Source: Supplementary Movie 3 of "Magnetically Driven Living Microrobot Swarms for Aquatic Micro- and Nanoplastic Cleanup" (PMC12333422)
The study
The authors use living magnetotactic bacteria (Magnetospirillum magneticum strain AMB-1) as "MTB biobots". The cells swim with flagella and contain magnetosomes, chains of magnetite crystals that respond to magnetic fields. The authors steer them with electromagnetic coils and test them for collecting plastic particles from water.

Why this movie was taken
It belongs to the description of steering modes, alongside no field, a directional field and a field rotating in the X–Y plane. Here the rotating field is in the X–Z plane; the operator can change the angle of that plane and the rotation frequency. Transmitted-light view, inverted microscope, 50× objective; no fluorescent marker is described. One panel on a black border. The last frame is labelled 3 Hz, "Real time", scale bar 10 µm, with a red curved arrow, presumably indicating the rotation. Other settings and the frame interval are not known. The small round dots and blurred dark patches are not identified.

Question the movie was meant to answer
How do the bacteria move under a field rotating in the X–Z plane, and does the movement depend on the field settings?

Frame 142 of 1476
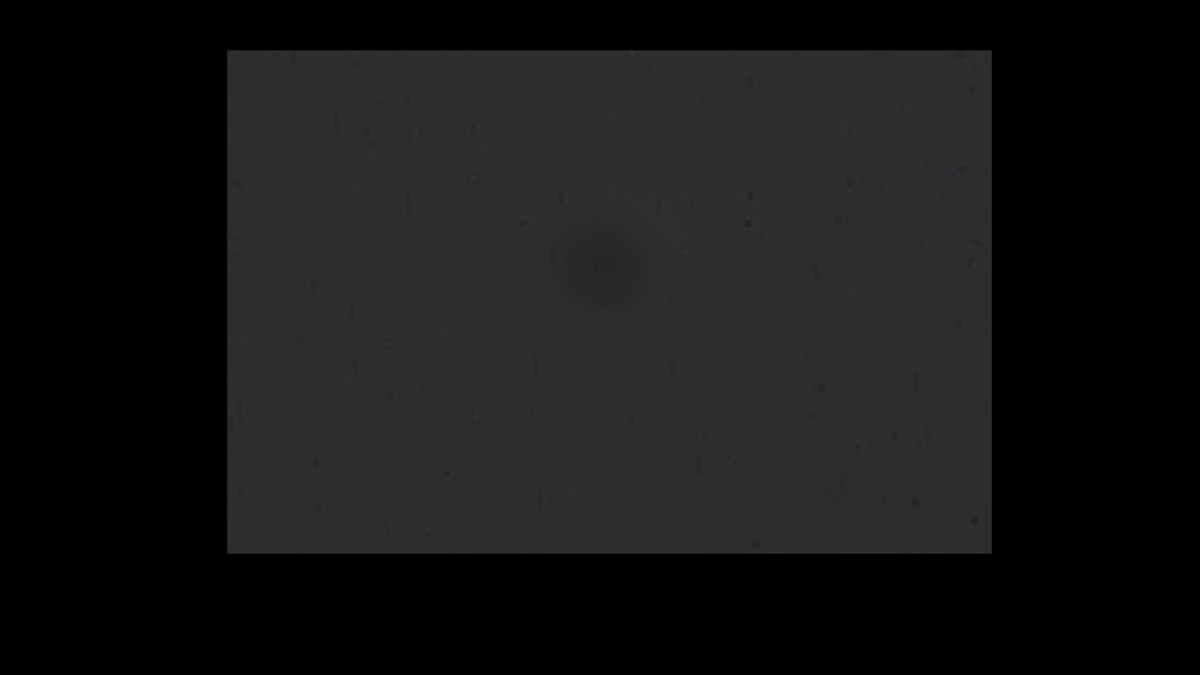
These are living *Magnetospirillum magneticum* AMB-1 cells, each a small motile magnet. In this species a chain of membrane-bound magnetite crystals, the magnetosomes, lies along the cell's long axis, so a field exerts a torque that turns the whole cell. Flagella at the poles supply the thrust: the field sets heading, the motors drive swimming. A field rotating in X–Z should tip cells end over end, out of the focal plane and back. Near a surface, unequal drag could convert that turning into rolling. Cells should keep pace only while magnetic torque exceeds viscous drag, so raising the frequency could make them lag or slip, which is what varying the settings can test.

At this moment the cells are sparse and well separated, and many of the elongated ones lie parallel to a single axis. Random swimmers would point in all directions, so their magnetic moments are probably already responding to a shared field, although flow could also align them. Other objects look short or round; some may be cells seen end-on, but particles or inactive cells are possible. The image is very dim, so faint cells may be missed. One still frame cannot show swimming or rotation, and no frequency is displayed yet.

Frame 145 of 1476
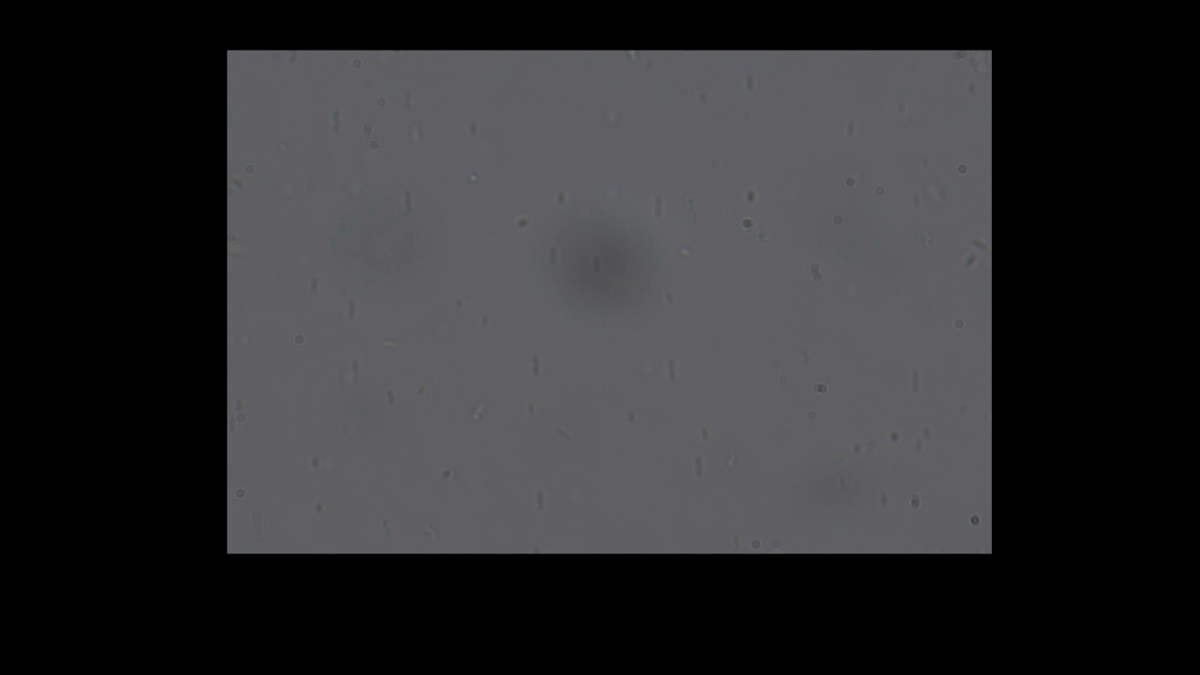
The cells show no detectable swimming, turning or tipping over these three frames: each keeps its place and orientation. The picture is only brightening as the clip fades in, so this says nothing yet about motility; the interval may be too short, or the opening image may be held still.

The clearer view strengthens the case for alignment. Many more rods now appear, most parallel to the same axis despite being far apart, as expected if one field is turning each cell's magnetosome chain, though flow remains possible. A minority lie obliquely or crosswise; these are perhaps weakly magnetic or surface-stuck cells. Rods of different lengths coexist. Cells following one field in step should tilt together, so these differences may reflect cell size or weaker following rather than rotation phase. The ringed round bodies are not part of the suspension: the same constellation recurs in the authors' recordings of other fields, so they are almost certainly dirt in the optics rather than end-on cells.

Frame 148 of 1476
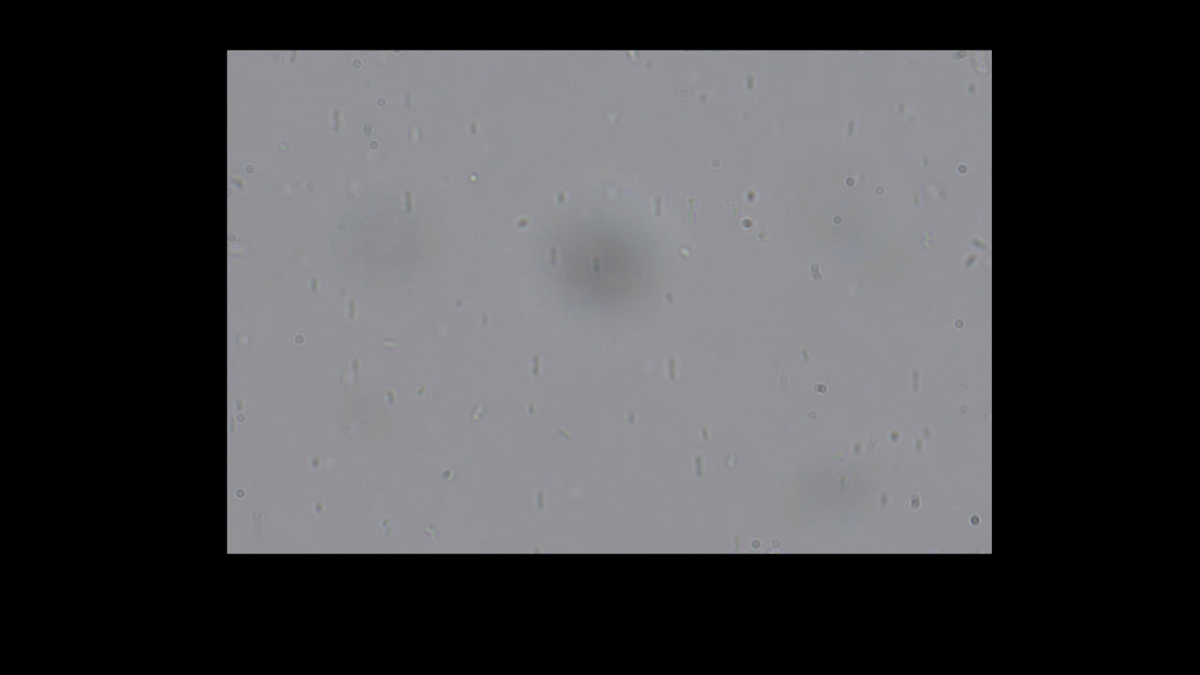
The bacteria still show no swimming, tipping or drift: every rod and round body keeps its place and angle while the picture goes on brightening. AMB-1 swims at roughly 10-45 µm/s depending on the medium (PMC10016748, PMC3861366), so at an ordinary video rate active cells should have shifted visibly by now. Because rods at every angle are equally motionless, the opening image is probably being held still during the fade-in. This is no evidence that the cells are inactive or the field is off.

The clearer picture does show the population's structure. Some cells appear dark and others bright, most simply because they lie at different depths, so the suspension is probably not one layer on the glass. A few are bent or wavy, fitting this species' helical body, and several aligned rods look divided along their length, perhaps helical turns or dividing cells. The ringed bodies are dirt in the light path and tell us nothing about the cells.

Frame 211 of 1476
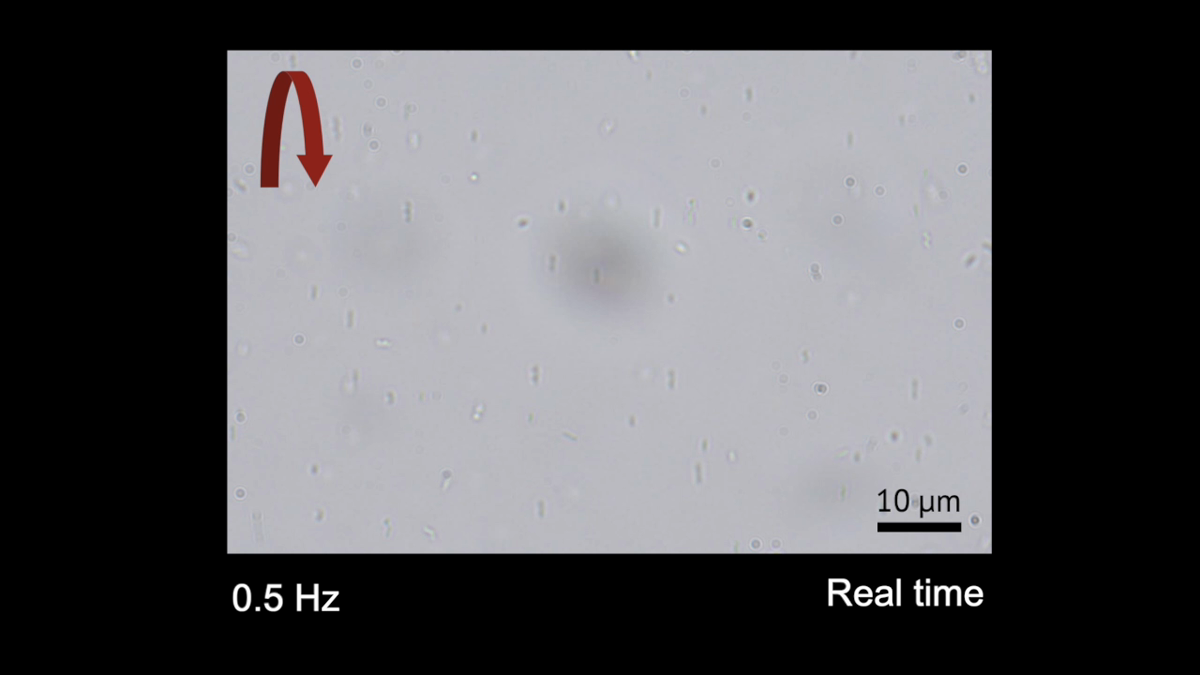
The aligned bacteria have begun to travel together: more than thirty rods shift about 1 µm along their own long axes, all toward the arrowhead, within a few frames of the start of play. The cells were still motionless while the 0.5 Hz label and rotation diagrams appeared, which confirms that the opening image was held still.

A few short or oblique cells do not move, probably because they are stuck to the glass, so the sample itself is not drifting, though flow could still carry the free cells. AMB-1 is usually reported without a preferred magnetic direction (PMC10016748), so a shared one-way shift is informative. Either most of these cells swim toward the same magnetic pole, or the field rolls them; one step cannot separate the two. Most rods still look similarly long, so end-over-end tipping is not yet shown; at 0.5 Hz a turn takes 2 s, and this is only a small fraction of one. One crosswise cell moved along its own, different axis, perhaps a weakly magnetic swimmer.

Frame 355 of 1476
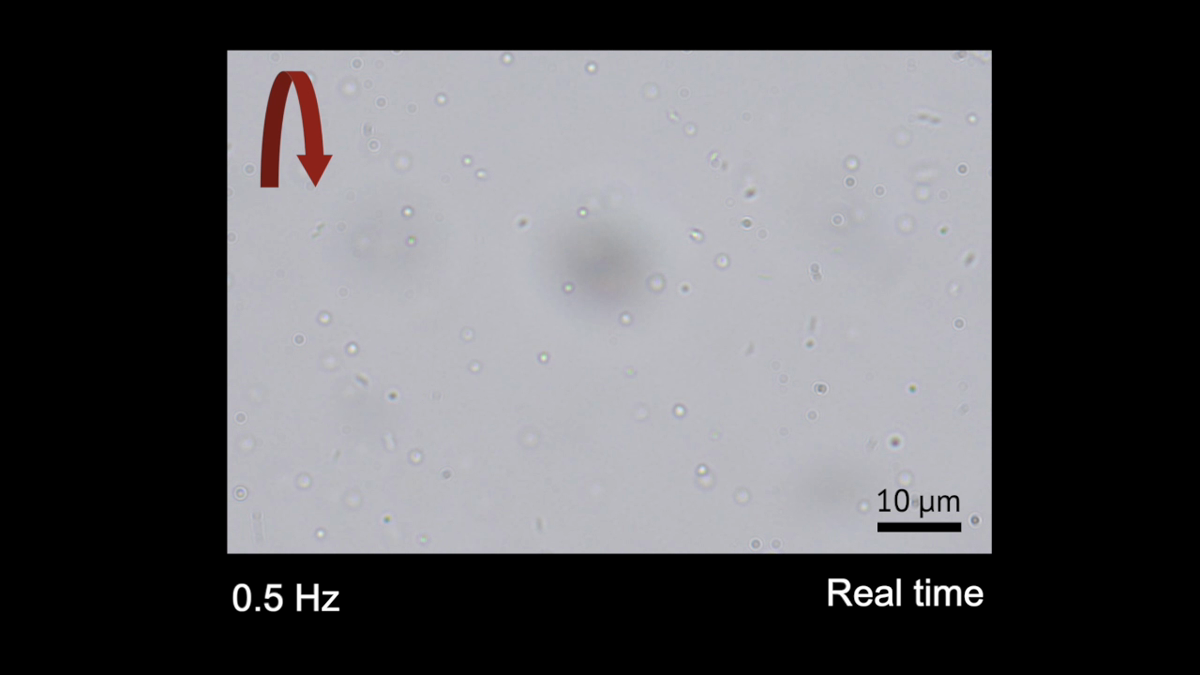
The bacteria now tumble end over end in time with the field, about three times in this interval. The mobile cells lie flat as rods along the arrow's axis, then stand end-on as round spots, then lie flat again, with a full turn taking about 46 frames. If that turn is the labelled 2 s, about 23 frames pass each second. Two attached cells shrink from rod to dot and back in place, so this is reorientation, driven by torque on the magnetosome chains.

Free cells also travel. Those that can be followed swing back and forth along the arrow's axis with a radius of about 5 µm while passing through focus, so flagellar thrust carries them round vertical loops at about 15 µm/s. They swing in phase, which means that nearly all swim toward the same magnetic pole. Net travel per turn is small and scattered, so steady rolling contributes little. Some cells remain oblique, perhaps following the field weakly.

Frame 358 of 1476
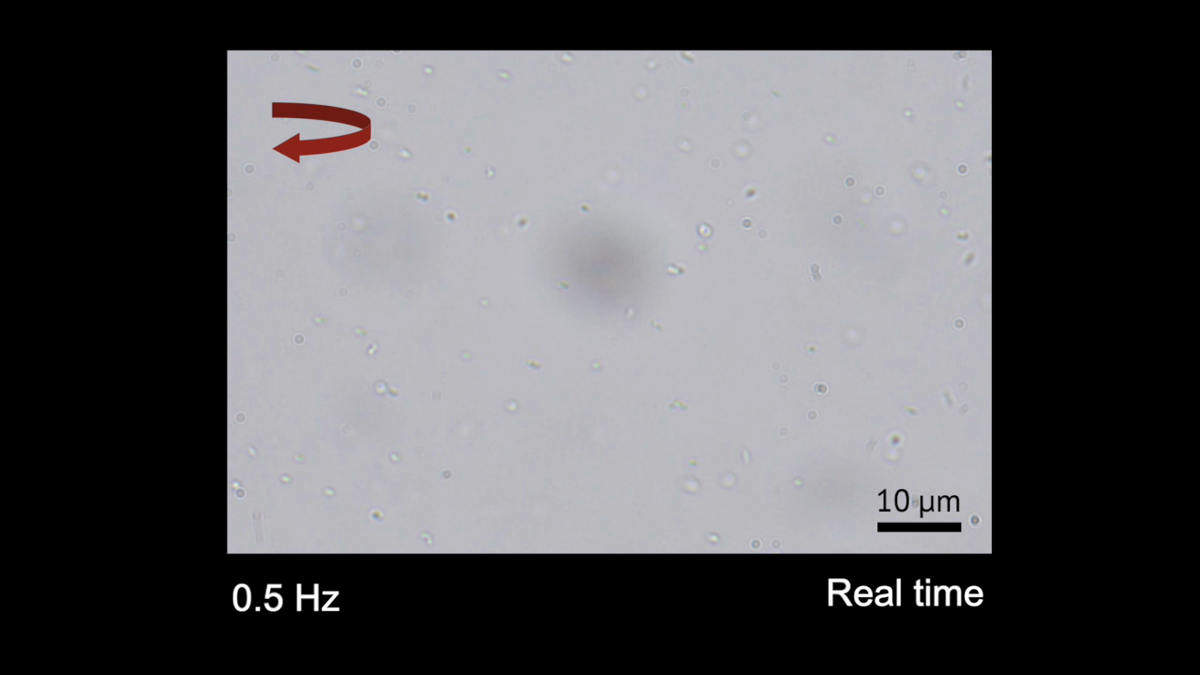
The bacteria are now under a field whose rotation plane has been turned to a new angle: the arrow swings through about a quarter turn while the label stays at 0.5 Hz. Many mobile cells no longer stand end-on as round bright spots but appear as short ovals, often lying roughly along the new arrow's direction. That is what half-tipped cells would look like if torque on the magnetosome chain were carrying their long axes through the new plane. A few remain round or oblique, perhaps lagging or weakly magnetic.

The switch is complete within two or three frames, whereas a full turn at this setting took about 46, so this is probably a cut in the footage. The rearranged mobile cells therefore cannot be used to measure speed or rolling direction, nor do they show how fast cells respond to a new plane. Several attached objects keep their places, so the same area is still in view.

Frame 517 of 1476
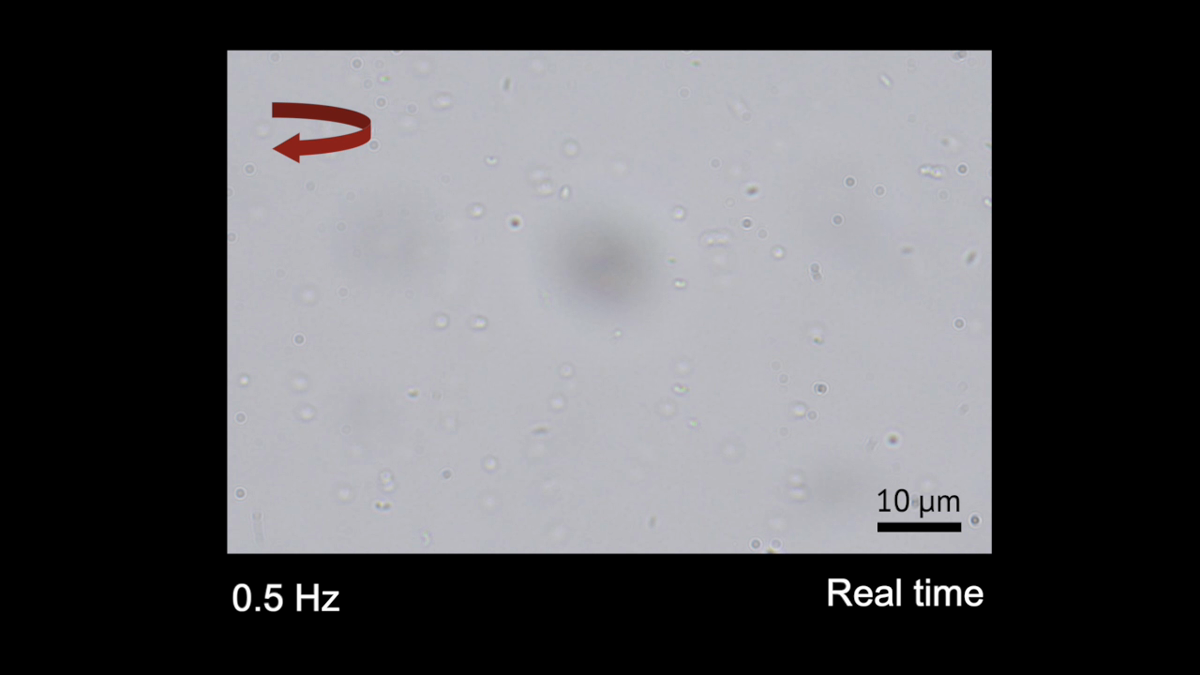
The bacteria tumble steadily in the new rotation plane, again one full turn about every 46 frames, so they keep step with the 0.5 Hz field. From half-tipped ovals they stand end-on as round spots, lie flat as rods along the arrow's axis, pass out of focus and repeat, ending mostly as round, defocused spots. An attached cell changes from dot to short rod in place, so this is turning, not replacement. The rods' axis follows the new plane, showing that magnetic torque on the magnetosome chains sets it.

The mobile population also moves in and out of focus together. Followed cells swing along the arrow's axis with a radius of about 4.8 µm, so the flagella drive them round vertical loops at about 15 µm/s. All but about one in twenty-six swing in phase, so nearly all swim toward the same magnetic pole. They return close to their starting points after each turn, with no consistent advance toward the arrowhead, so rolling is not visible.

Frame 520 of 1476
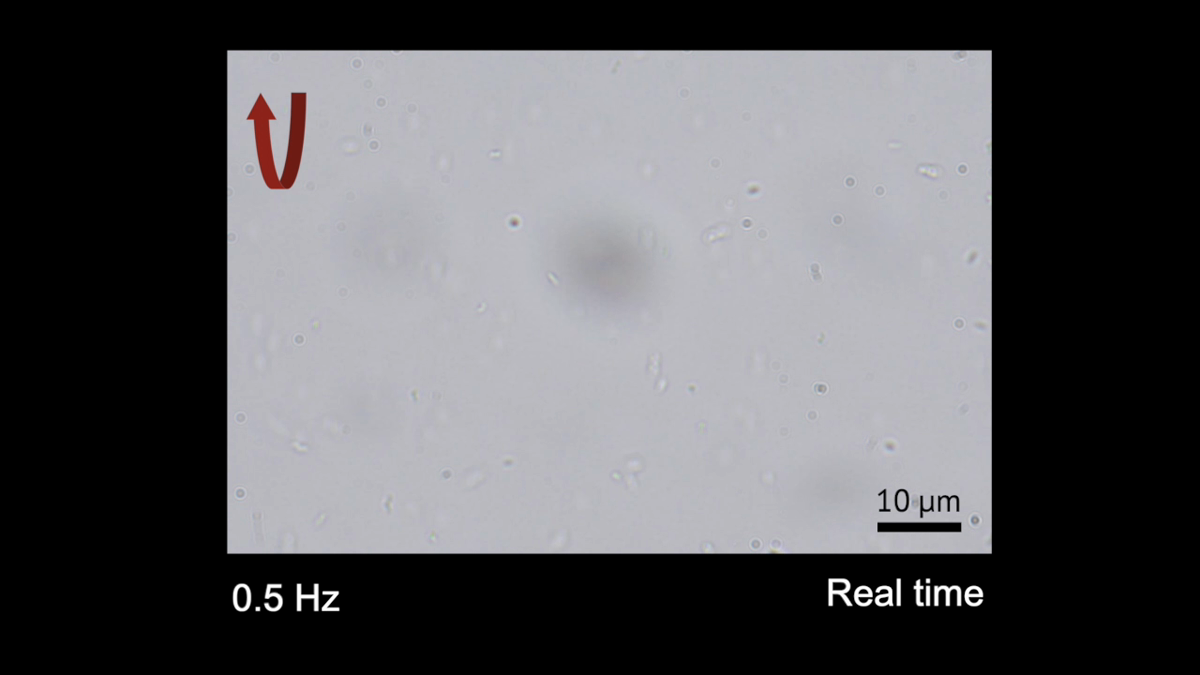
The bacteria are now under another rotation plane, about a quarter turn from the last, still at 0.5 Hz. Many round, end-on spots have been replaced by faint, elongated cells, several lying along the new arrow's axis, as expected if magnetic torque on the magnetosome chains now tips the cells within that plane. The match is incomplete: some cells, including several in sharper focus, lie oblique or crosswise. They may be near or touching the glass, weakly magnetic, or still turning into the plane.

The rearrangement takes only two or three frames, a small part of a turn, so this is again probably a cut and gives no response time or swimming speed. One apparently anchored elongated object keeps its place but has changed from lying along the old arrow to lying steeply, closer to the new one, so it is probably an attached cell that pivots with the field. Repeated tumbling in this plane is not yet shown.

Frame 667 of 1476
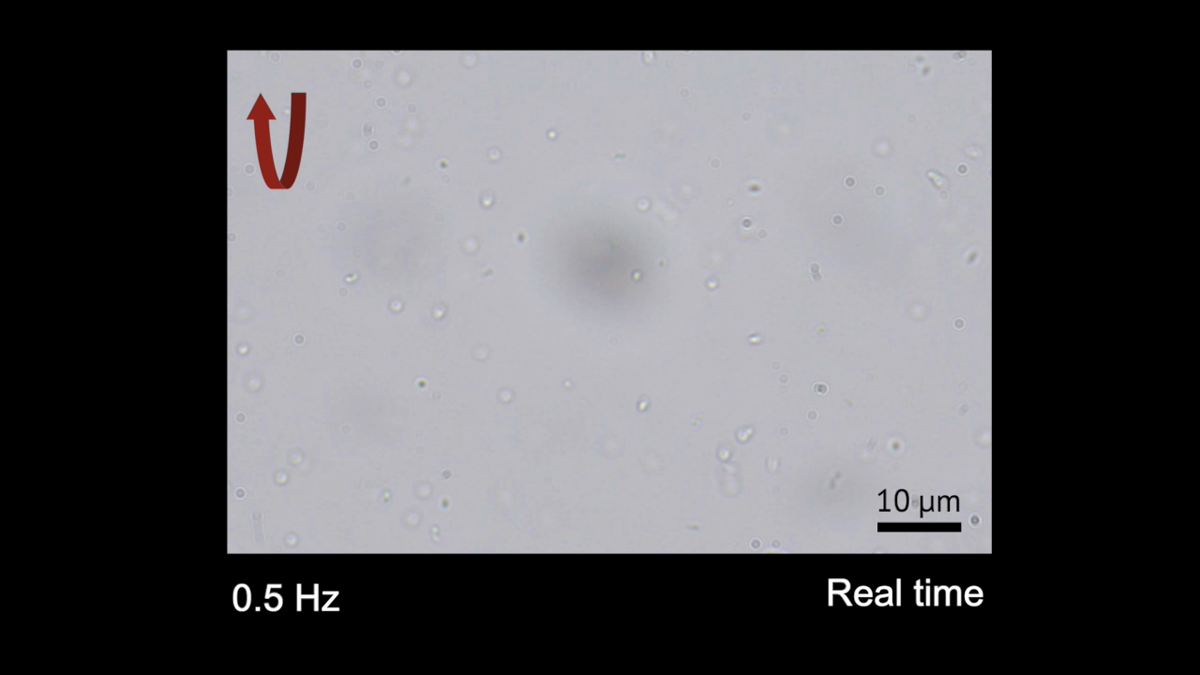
The bacteria are now tumbling through this third rotation plane as well, again one turn about every 46 frames. Mobile cells come into focus as rods lying along the new arrow's axis, blur while still elongated, appear as aligned rods again, then blur and finish mostly as round, end-on spots. One apparently attached, wavy cell keeps its place and shortens from rod to dot, so cells are tipping rather than being replaced.

Rods followed the previous arrow too, about a quarter turn away. The chosen field plane therefore sets the axis, through torque on the magnetosome chains, and a fixed flow is a poor explanation. Followed cells now swing along the new axis with a radius of about 4.6 µm, so the swimming loops have turned with the plane while keeping their size; at least two cells seem to swing in the opposite phase. Loops bring the cells back near their starting points, with no clear net travel.

A curved cell stays in focus and oblique while shifting only slightly, perhaps held near the glass or weakly magnetic.

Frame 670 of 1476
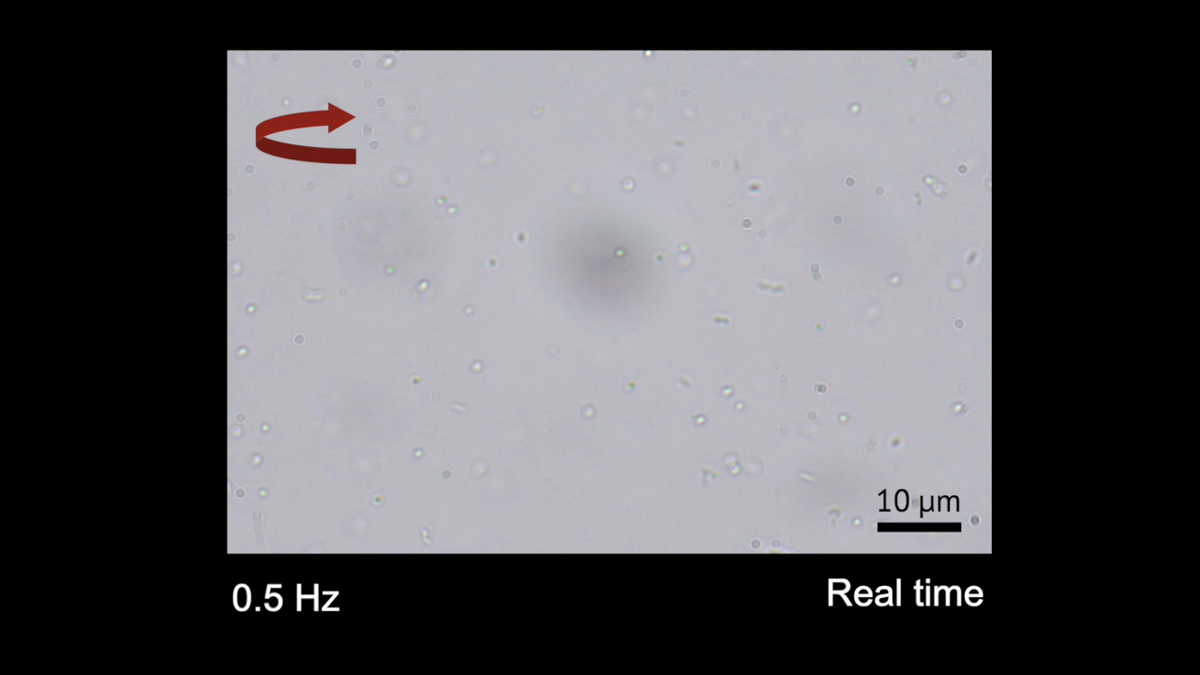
The bacteria are now under a fourth field setting, another quarter turn from the last and still at 0.5 Hz. Most mobile cells are compact spots, many sharper than the blurred ones before, as expected of cells standing nearly end-on close to the focal plane. The few that lie flat, some faint, point roughly along the new arrow's axis, consistent with magnetosome chains held within the new plane. With so many cells upright, this one view supports that plane only modestly.

If each change has been a quarter turn, this plane shares its axis with the second setting, and what differs would be the sense of rotation. Reversing that sense should reverse any field-driven rolling, a useful test of whether net travel is steered.

The complete rearrangement within two or three frames again suggests a cut, so it gives no speed or response time. Several oblique or crosswise cells stay put, probably attached to the glass. Tumbling at this setting is not yet shown.

